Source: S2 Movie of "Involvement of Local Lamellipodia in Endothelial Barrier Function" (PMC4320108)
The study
The authors film live human umbilical vein endothelial cells (HUVEC) in confluent monolayers, treat them with agents that weaken or strengthen the endothelial barrier, and compare cytoskeleton and junction dynamics with separate measurements of barrier function.

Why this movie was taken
It follows the actin cytoskeleton after 1 U/ml thrombin, a known barrier-disrupting agent. It continues the untreated baseline recording of the same cells (S1 Movie). Cells express GFP-actin, shown in greyscale (brighter means more GFP-actin); it is incorporated into actin fibres. Expression varies, and not all cells in a monolayer necessarily express it, so a dark area is not necessarily empty. Single panel, widefield fluorescence, 37°C. Thrombin is added at 60 min on the printed clock, the first frame, and is not washed out. The clock runs to 119.5 min, about 0.5 min per frame. No scale bar is visible in the frames supplied. GFP faded during the baseline recording, so brightness and contrast were readjusted for this movie.

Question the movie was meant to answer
Do actin structures, cell edges, cell shape or cell-cell contacts change after thrombin, and if so where and when?

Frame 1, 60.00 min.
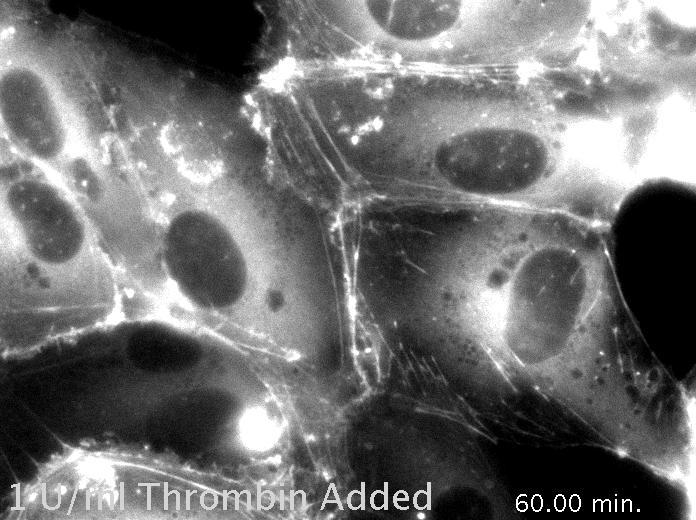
These endothelial cells hold a joined but restless monolayer just as thrombin arrives, so this frame serves as the pre-response state. In a vessel lining, VE-cadherin junctions join neighbouring cells and are anchored to cortical actin, while small lamellipodia repeatedly overlap and reseal the borders. Barrier strength depends on the balance between this adhesion and protrusion and actomyosin tension.

Here GFP-actin is concentrated at cell borders: long, roughly parallel bundles run along several contacts and meet at bright multicellular corners. Irregular clouds of actin sit inside the left-centre and upper-middle cells, and a very bright actin mass fills one end of the dim lower-left cell. Short, separate fibres lie near the base of the right-hand cell, but few thick stress fibres cross the cell bodies. Much of the label is diffuse, probably unpolymerised actin, and it is weaker over the nuclei. The fringed edges bordering the dim cell look like small ruffles; the baseline recording of these cells shows such ruffles and clouds forming and dissolving before thrombin. The sharply bounded black areas may be non-expressing cells rather than gaps.

In other endothelial work, thrombin cleaves PAR1, and calcium and RhoA–ROCK signalling raise myosin activity within minutes. The test is whether the cells now lose edge protrusions, build tension-bearing fibres, retract or part at their contacts. None of this can be judged yet.

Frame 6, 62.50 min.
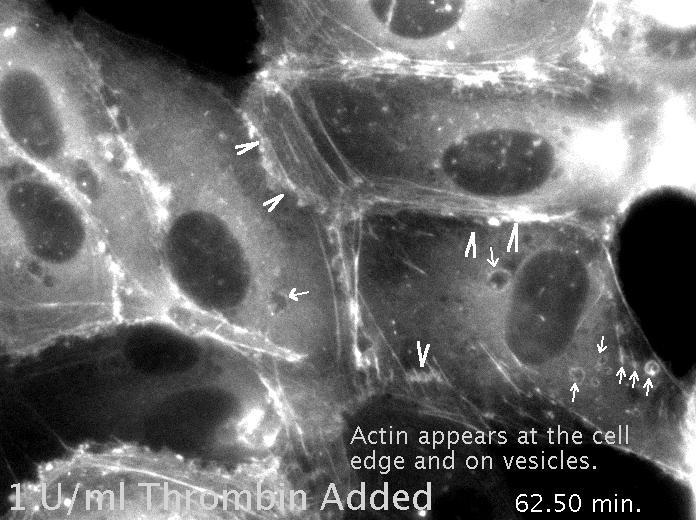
Within two and a half minutes of thrombin, the cells redistribute actin without yet pulling apart. In the right-hand cell, vesicles that had excluded GFP-actin acquire actin coats: several small ones show clear rings by 61.5 min, and actin also collects around a larger one beside the nucleus. By 62.0 min, actin builds sharply along this cell's border with its upper neighbour, and a small fringe appears near its lower edge. Meanwhile, the actin clouds inside the left-centre and upper-middle cells and the bright mass in the lower-left cell break up, as actin lines the left-centre cell's border with its left neighbours.

This speed fits receptor-triggered calcium and Rho-family signalling driving local actin assembly. The right-hand cell's perinuclear signal falls by nearly half while its thin side towards the left-centre cell brightens. Bleaching cannot explain opposite changes in one cell, so actin probably leaves the cell centre for the periphery, and monomer use or a change in cell thickness could both contribute.

The coated vesicles may be endosomes or macropinosomes; in other HUVEC work, actin rings form on secretory granules as they fuse with the plasma membrane (PMC8794916), but actin alone cannot identify them. Coats also appeared near this cell's outer edge before thrombin, so what is new is the burst.

Cell outlines and most bundles persist, with no clear new gap, so actin assembly here precedes any obvious retraction.

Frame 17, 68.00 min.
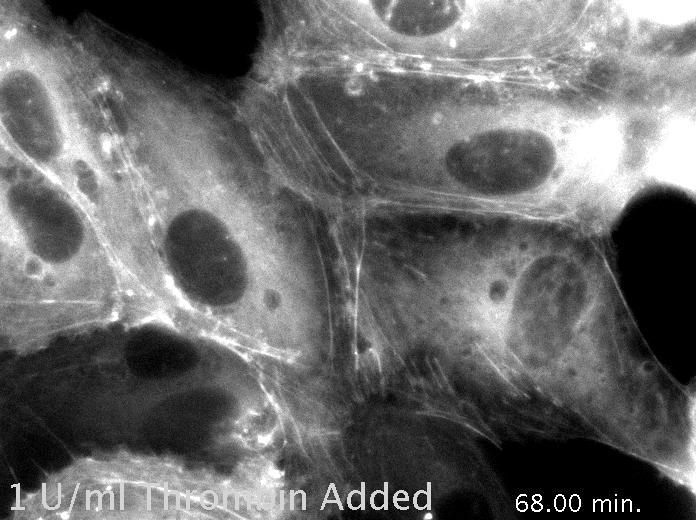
The first burst of actin assembly is transient. In the right-hand cell, actin around the vesicles near its outer edge peaks at about 62.5–63.5 min and is mostly gone by 65 min, leaving dark, uncoated vesicles. Its fringe and the border with its upper neighbour follow by about 66 min. The upper-middle cell also loses its ruffled left margin, most abruptly at 65–66 min. Longer bundles persist, so the loss is selective for short-lived edge actin. A few rings appear elsewhere, so coating has not stopped in every cell.

From about 63.5 min, diffuse signal rebuilds around the right-hand cell's nucleus, reversing the earlier fall and recovering most of it by 68 min. The thin side towards the left-centre cell keeps brightening until about 66.5 min and then holds; only the outer edge dims as its coats vanish. The cell centre therefore does not refill by draining the whole periphery. Monomer released from disassembled coats and edges is a simpler explanation than cytoplasm being drawn inward, although some rounding up of the centre could add to it. The nucleus becomes mottled, perhaps from folding or overlying vesicles.

RhoA–ROCK–myosin signalling may be rising by now, though nothing visible here reports it. Loss of protrusions would weaken border resealing, yet no clear new gap has opened.

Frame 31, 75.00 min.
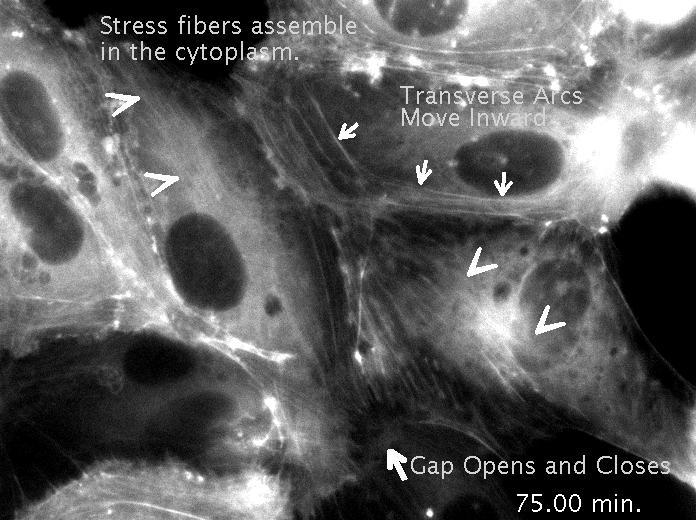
The endothelial cells now convert the thrombin signal into contractile architecture. In the right-hand cell, fine parallel actin fibres multiply from about 70 min, converging on a brightening zone beside the nucleus, while its thin side towards the left-centre cell now dims. Fainter fibres emerge in the upper part of the left-centre cell by 74–75 min. RhoA is probably driving both sides of this: formin-based filament assembly and ROCK-dependent myosin activation. The right-hand nucleus is displaced slightly outward and its lower part is veiled by the bright zone, without clear narrowing, so compression is not established.

Border bundles in the upper-middle cell loosen into separate arcs that begin to shift towards its interior, probably pulled by myosin. This cell's bundles and nucleus were already drifting the same way before thrombin, so part of the movement is the whole cell migrating. Its upper border becomes clumped and less continuous, as uneven tension on junctions might produce. Protrusion is not abolished, though: a tuft of actin forms on its left margin at 71.5–72.5 min, then shrinks.

The authors mark a gap at the lower multicellular corner. The area there darkens as neighbouring edges thin, but dim, low-expressing cells prevent me confirming a through-hole.

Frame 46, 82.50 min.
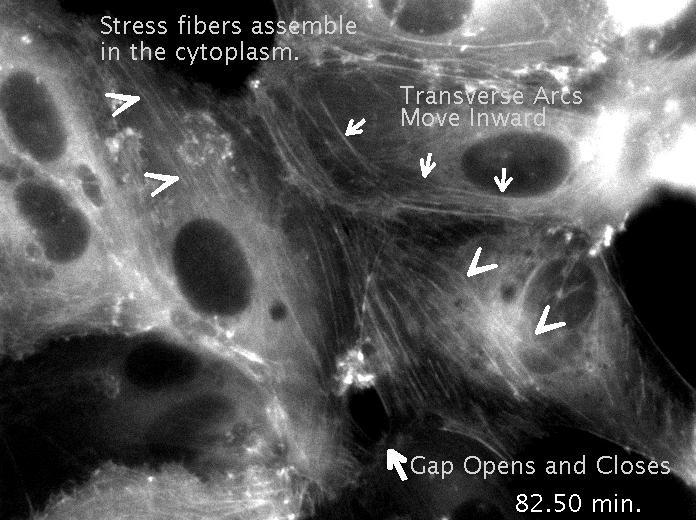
The endothelial monolayer now parts: contraction locally overcomes adhesion where three cells meet. A thin slit at the lower multicellular corner, visible from about 77 min, opens abruptly between 79 and 81 min to about two-fifths of the area of the left-centre cell's nucleus. It is now darker than the dim cell beside it, so a real gap is much more likely than thinning alone. Fibres in the right-hand cell sharpen into long parallel bundles running towards the gap, and more emerge in the left-centre cell, so tension is probably concentrating at this corner, where junctions pull from several directions. The lines crossing the right-hand nucleus also sharpen, which could be folds or overlying fibres.

Actin assembly is restarting at the same time. A tuft builds on the gap's upper margin from about 79.5 min and advances into the opening, which stops growing at 81 min and has begun to shrink by 82.5 min. Local protrusion is therefore probably resealing it already. Another tuft appears at the right-hand cell's upper corner by 81–82.5 min.

Inside the left-centre cell, an actin cloud appears from 79 min, spreads as a ring of patches and is weakening by 82.5 min, in the region where a cloud stood before thrombin. A travelling wave of dorsal assembly fits this best; vesicle coating is also possible.

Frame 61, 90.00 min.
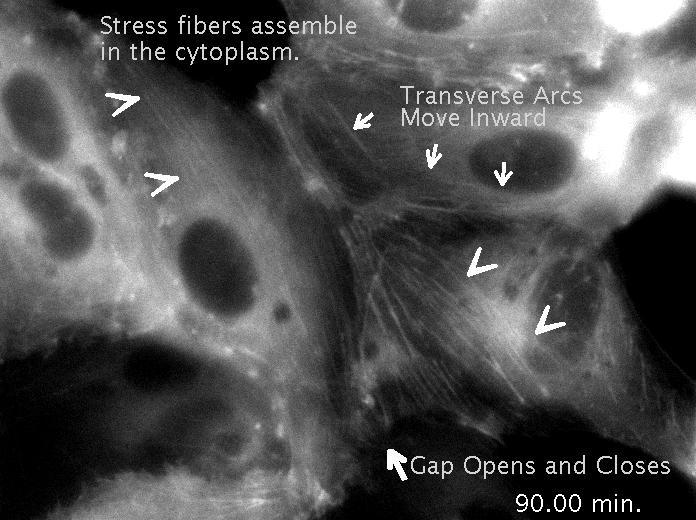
The monolayer closes one gap while another contact starts to part. The opening at the lower corner, already past its peak, shrinks to about half by 85 min and is essentially closed by 89–90 min as thin cytoplasm spreads in from its margins, and the actin tuft on its upper margin shrinks to small patches. That order fits local Arp2/3- and Rac-driven protrusion advancing a thin edge over the hole, then disassembling, although neither regulator is visible and relaxation of a neighbouring cell could also help.

At the same time, the upper-middle cell withdraws its left edge, and the arcs behind that edge sweep inward faster than its inner strands. From about 84.5 min a dark wedge opens from the upper black region down its contact with the left-centre cell, reaching about a third of a nuclear length across by 89–90 min. Contraction has probably pulled this overlap apart; a non-expressing neighbour could still floor the wedge, so a through-hole is unproven.

The right-hand cell keeps its long parallel bundles and the left-centre cell gains finer aligned fibres in its upper part, so RhoA–ROCK signalling probably persists and gap closure does not require stress fibres to disassemble. The left-centre cell's cloud disperses by about 84–85 min, as does the right-hand cell's corner tuft.

At 90 min focus has shifted, so the fading of border bundles and nuclear lines is not reliable evidence of actin loss.

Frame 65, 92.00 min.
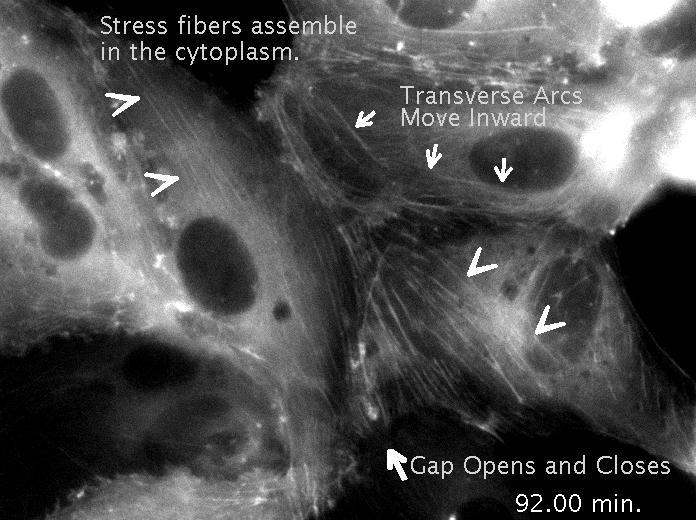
The monolayer holds its contractile state over these two minutes, with only small, local actin assembly at its edges. With focus restored from 90.5 min, the border bundles, the upper-middle cell's arcs and the lines over the right-hand nucleus all reappear, so the fading at 90 min was optical rather than disassembly. The left-centre cell's fine parallel fibres and the right-hand cell's long bundles also persist, suggesting that myosin tension is still being maintained. The apparent sharpening of fibres since 90 min cannot be counted as new growth.

At the resealed corner, actin patches gather along the right-hand cell's margin from about 91 min and remain at 92 min, with no clear reopening. They may be small ruffles reinforcing the contact, or adhesion sites under load. Small actin foci also appear and shift along the upper-right cell's edge beside the black region from 91 min, consistent with brief protrusive activity. Edge remodelling therefore continues alongside tension.

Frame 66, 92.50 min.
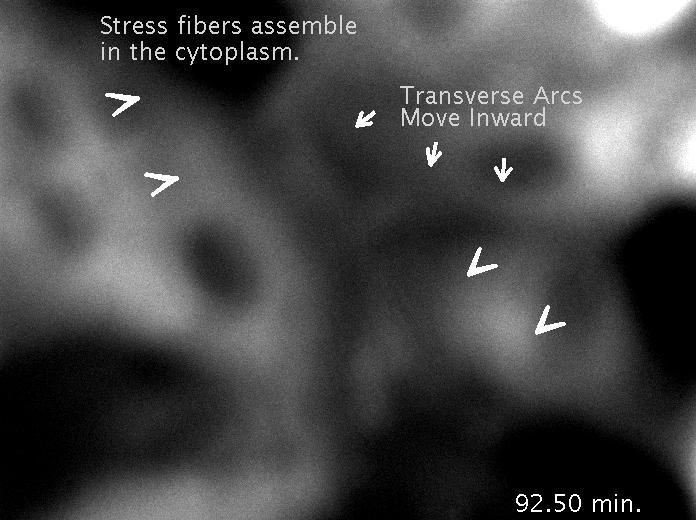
The cells show no change I can assign to biology in this half minute, because focus is lost across the whole field. Fibres, arcs, border bundles and edge patches vanish together in every cell. Thrombin-driven disassembly would not be expected to erase such different actin structures at once, and it would not blur the nuclear outlines as well.

What survives is the coarse distribution of GFP-actin. The left-centre nucleus still excludes the label in about the same place, the right-hand cell keeps its brighter zone beside the nucleus, and the cell bodies occupy roughly the same territories. The monolayer has therefore not undergone a large collapse or detachment. Whether the lower corner stays sealed, and whether the stress fibres remain under tension, cannot be judged here; a small gap could be hidden by the blur. The state at 92 min remains the last reliable reading: contractile, with the lower corner resealed but the upper-middle and left-centre cells parted beside the upper black region.

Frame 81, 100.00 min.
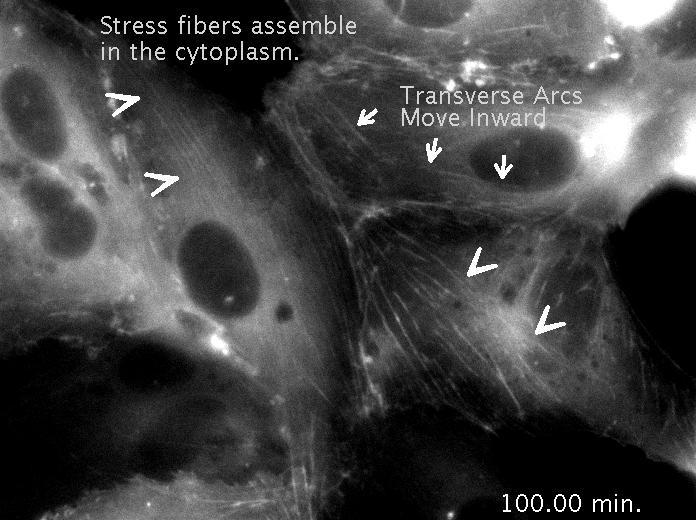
The upper-middle and left-centre cells now separate further along their contact, while edge actin returns elsewhere and stress fibres stay in place. The dark wedge between these cells is about half as wide again near its mouth by 96–100 min, and its tip creeps down the contact. The upper-middle cell's outer arcs move inward with the retreating margin, so contraction probably drives the parting, although a non-expressing cell could lie beneath. The right-hand cell still carries long bundles and the left-centre cell its fine parallel fibres, so the contractile architecture survived the blurred interval, which suggests continuing RhoA–ROCK–myosin activity.

Around this core, edge actin turns over within minutes. A beaded line along the left-centre cell's border with the dim lower-left cell is strong at 94–96 min, then thins, and by 100 min actin gathers in a bright cluster beneath its nucleus. Clumps build along the upper-middle cell's upper border from about 97.5 min, while a focus on its left margin beside the black region disappears soon after 94 min. Rac- and Arp2/3-driven ruffles probably account for much of this, perhaps helping reseal strained contacts.

No gap clearly reopens at the lower corner, although dim neighbouring cytoplasm could hide a small one. Closure and separation therefore coexist in one monolayer under the same thrombin.

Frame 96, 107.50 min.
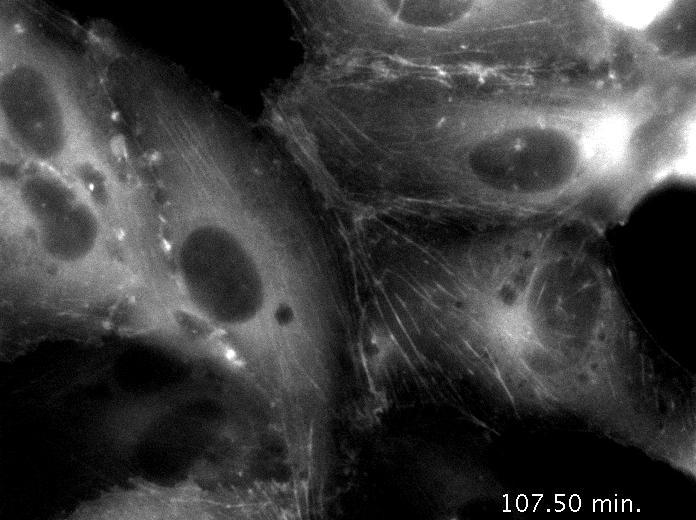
The endothelial cells shift from isolated edge patches to more extended actin assembly along some contacts, while most contractile fibres remain and the parted contact stays open. Along the left-centre cell's border with its left neighbours, actin foci near the nucleus at 102.5 min become a beaded line by 106–107.5 min. The cluster beneath that nucleus shrinks by 102.5 min, then rebuilds by 107.5 min, so it is a site of repeated assembly. The clumps on the upper-middle cell's upper border give way to strands linked by small patches. Branched, Rac-driven assembly probably feeds these contacts, perhaps rebuilding junctional actin; the beads could instead mark junctions under tension, and VE-cadherin is not visible to decide.

Between the upper-middle and left-centre cells, the dark wedge keeps its width at the mouth but extends farther down the contact, while the outer arcs have nearly stopped moving inward. Retraction has probably reached a new balance, without resealing.

The right-hand cell keeps its long bundles, and the left-centre cell its fine fibres, so tension probably persists. The right-hand nucleus looks clearer as the signal veiling it fades, but its width hardly changes, so this is not evidence of easing compression. The lower corner shows no clear reopening.

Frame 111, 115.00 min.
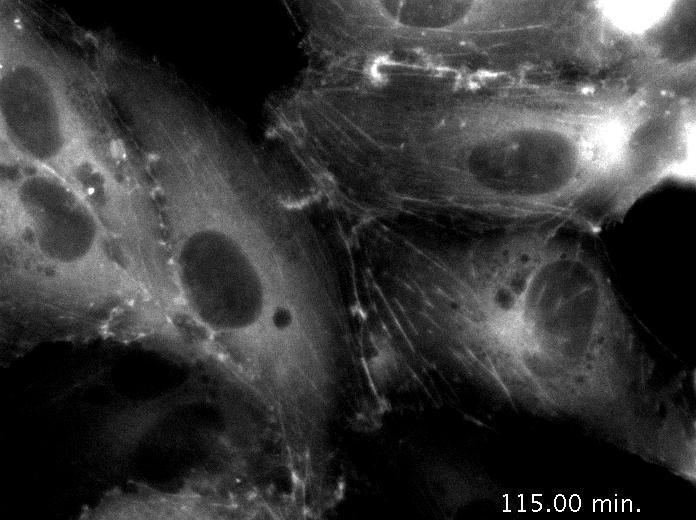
The monolayer now devotes more actin to moving edge structures while its contractile framework largely remains. At the border between the left-centre and upper-middle cells, an actin patch appears by 109 min, travels along the parted contact towards the three-cell corner, and by 113–115 min has spread into a thin arc reaching from the upper-middle cell across the dark space to the left-centre cell. This directional advance favours a travelling ruffle or overlapping lamellipodium, probably driven by Rac and Arp2/3, over a fixed adhesion under load. It looks like an attempt to bridge the separated contact, but the wedge above it stays open and is slightly wider than at 107.5 min.

Along the upper-middle cell's upper border, clumps re-form from 110 min and consolidate into a hook-ended band. Actin beneath the left-centre nucleus fades, rebuilds around 112.5 min, then thins, while another cluster flares and disperses at its left neighbours' lower border. These sites may be testing or reinforcing contacts.

The right-hand cell's long bundles persist, but the left-centre cell's fine fibres look fainter, which could mean partial relaxation or simply fading label. Small dark slots along these two cells' border might be tiny separations, but through-gaps cannot be established.

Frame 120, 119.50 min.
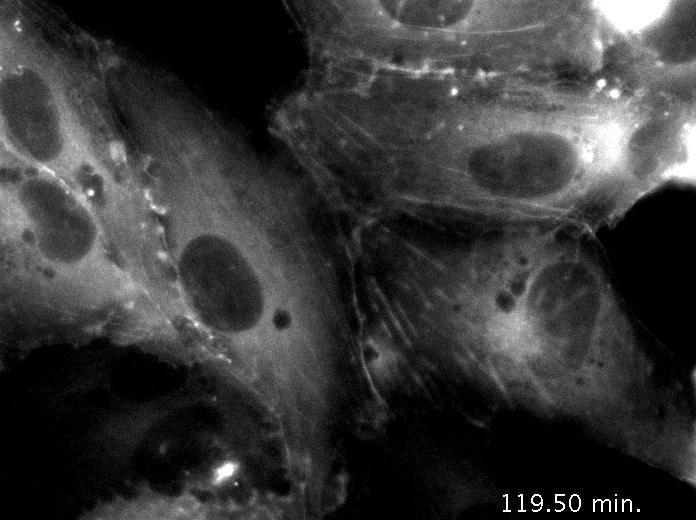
The endothelial cells end the recording with edge actin still turning over quickly on a slower contractile framework. The arc that crossed towards the left-centre cell disperses by about 116.5–117.5 min without closing the space, supporting a transient ruffle over a fixed adhesion. The upper-middle and left-centre cells therefore finish still parted beside the upper black region, at the widest separation of the hour. On the upper-middle cell's upper border, the hook shrinks to a focus by 117 min, a new burst forms farther along at 118 min, and a thin beaded line remains at 119.5 min. Branched assembly probably moves between sites along this strained contact. The left neighbours' lower-border cluster also largely disperses.

A compact, intense actin focus appears within the dim lower-left cell by 117.5–118 min and persists, near where its bright actin mass stood at 60 min, perhaps a dorsal ruffle or coated vesicle at a favoured site.

The right-hand cell's bundles are still crisp at 118 min; they soften only in the last minute, together with structures in other cells, so defocus rather than relaxation is the likely cause. The lower corner shows no clear reopening. One gap has closed and another contact has stayed open, with stress fibres and thrombin both still present.

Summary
Endothelial barrier integrity depends on junctional adhesion and edge protrusion balancing actomyosin tension. At 60 min, actin lies mainly in border bundles, ruffle-like edges and a few intracellular clouds. By 61.5–62.5 min, the clouds break up, actin assembles transiently around vesicles and at some contacts, and the right-hand cell's perinuclear signal falls by nearly half; by 65–66 min the new actin and some edge ruffles are mostly gone. From about 70 min, parallel fibres form in the right-hand cell, then more faintly in the left-centre cell, while border bundles loosen into arcs that move inward. Thrombin probably drives this through PAR1, RhoA–ROCK and myosin, none of which is visible.

A small gap at the lower three-cell corner opens abruptly at 79–81 min, shrinks as actin-rich protrusion advances, and is essentially closed by 89–90 min, although stress fibres remain. Meanwhile the upper-middle cell withdraws its left edge, and from about 84.5 min a dark wedge opens along its contact with the left-centre cell; it widens and is still open at 119.5 min. From 94 min, short-lived edge actin becomes more extensive, probably through Rac and Arp2/3. Right-hand bundles persist to the end; left-centre fibres look fainter, but the label has faded by about half and relaxation is unproven.

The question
The movie answers partly. Actin structures clearly change: stress fibres are sparse at 60 min, evident at 75 min and prominent at 92 min. Border bundles in the upper-middle cell, present from the start, become arcs that move inward. That cell was already drifting the same way during baseline, so only the faster outer arcs are clearly new. Edges lose ruffles by 65–68 min, and dynamic edge actin becomes more extensive after 94 min. Contacts change in two places: the lower-corner gap opens and closes, while the upper-middle and left-centre cells part and stay parted. No such wedge appears in the baseline recording. Most cells keep their territories; the upper-middle cell's left margin clearly retracts.

The movie cannot establish leakage, junction protein loss or causation by thrombin alone: it shows one field without a vehicle control, and dim or non-expressing cells can hide or mimic gaps. Focus loss makes 92.5 min unreadable.

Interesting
1. Vesicles in the right-hand cell gain actin coats within two minutes, then lose them. This could reflect macropinosome or endosome processing, or secretion. The coating is clear, its identity uncertain, and some coats occurred before thrombin. Image dextran uptake, Rab5 and von Willebrand factor alongside actin.

2. Two contacts have opposite fates under the same thrombin: one gap closes in about nine minutes, whereas the parted upper contact is crossed only by a transient ruffle and stays open. Local differences in tension, protrusion or the presence of a non-expressing neighbour could decide this. The two histories are fairly secure, the cause is not. Repeat with a membrane dye marking every cell and traction measurements.

3. The gap closes while stress fibres persist, so local protrusion may reseal contacts before tension falls. The tuft appears at about 79.5 min, just before the gap peaks at 81 min. The order is fairly secure for this one gap; the mechanism is not. Combine VE-cadherin imaging and Rac and RhoA biosensors, then inhibit Arp2/3 or ROCK just after a gap opens.

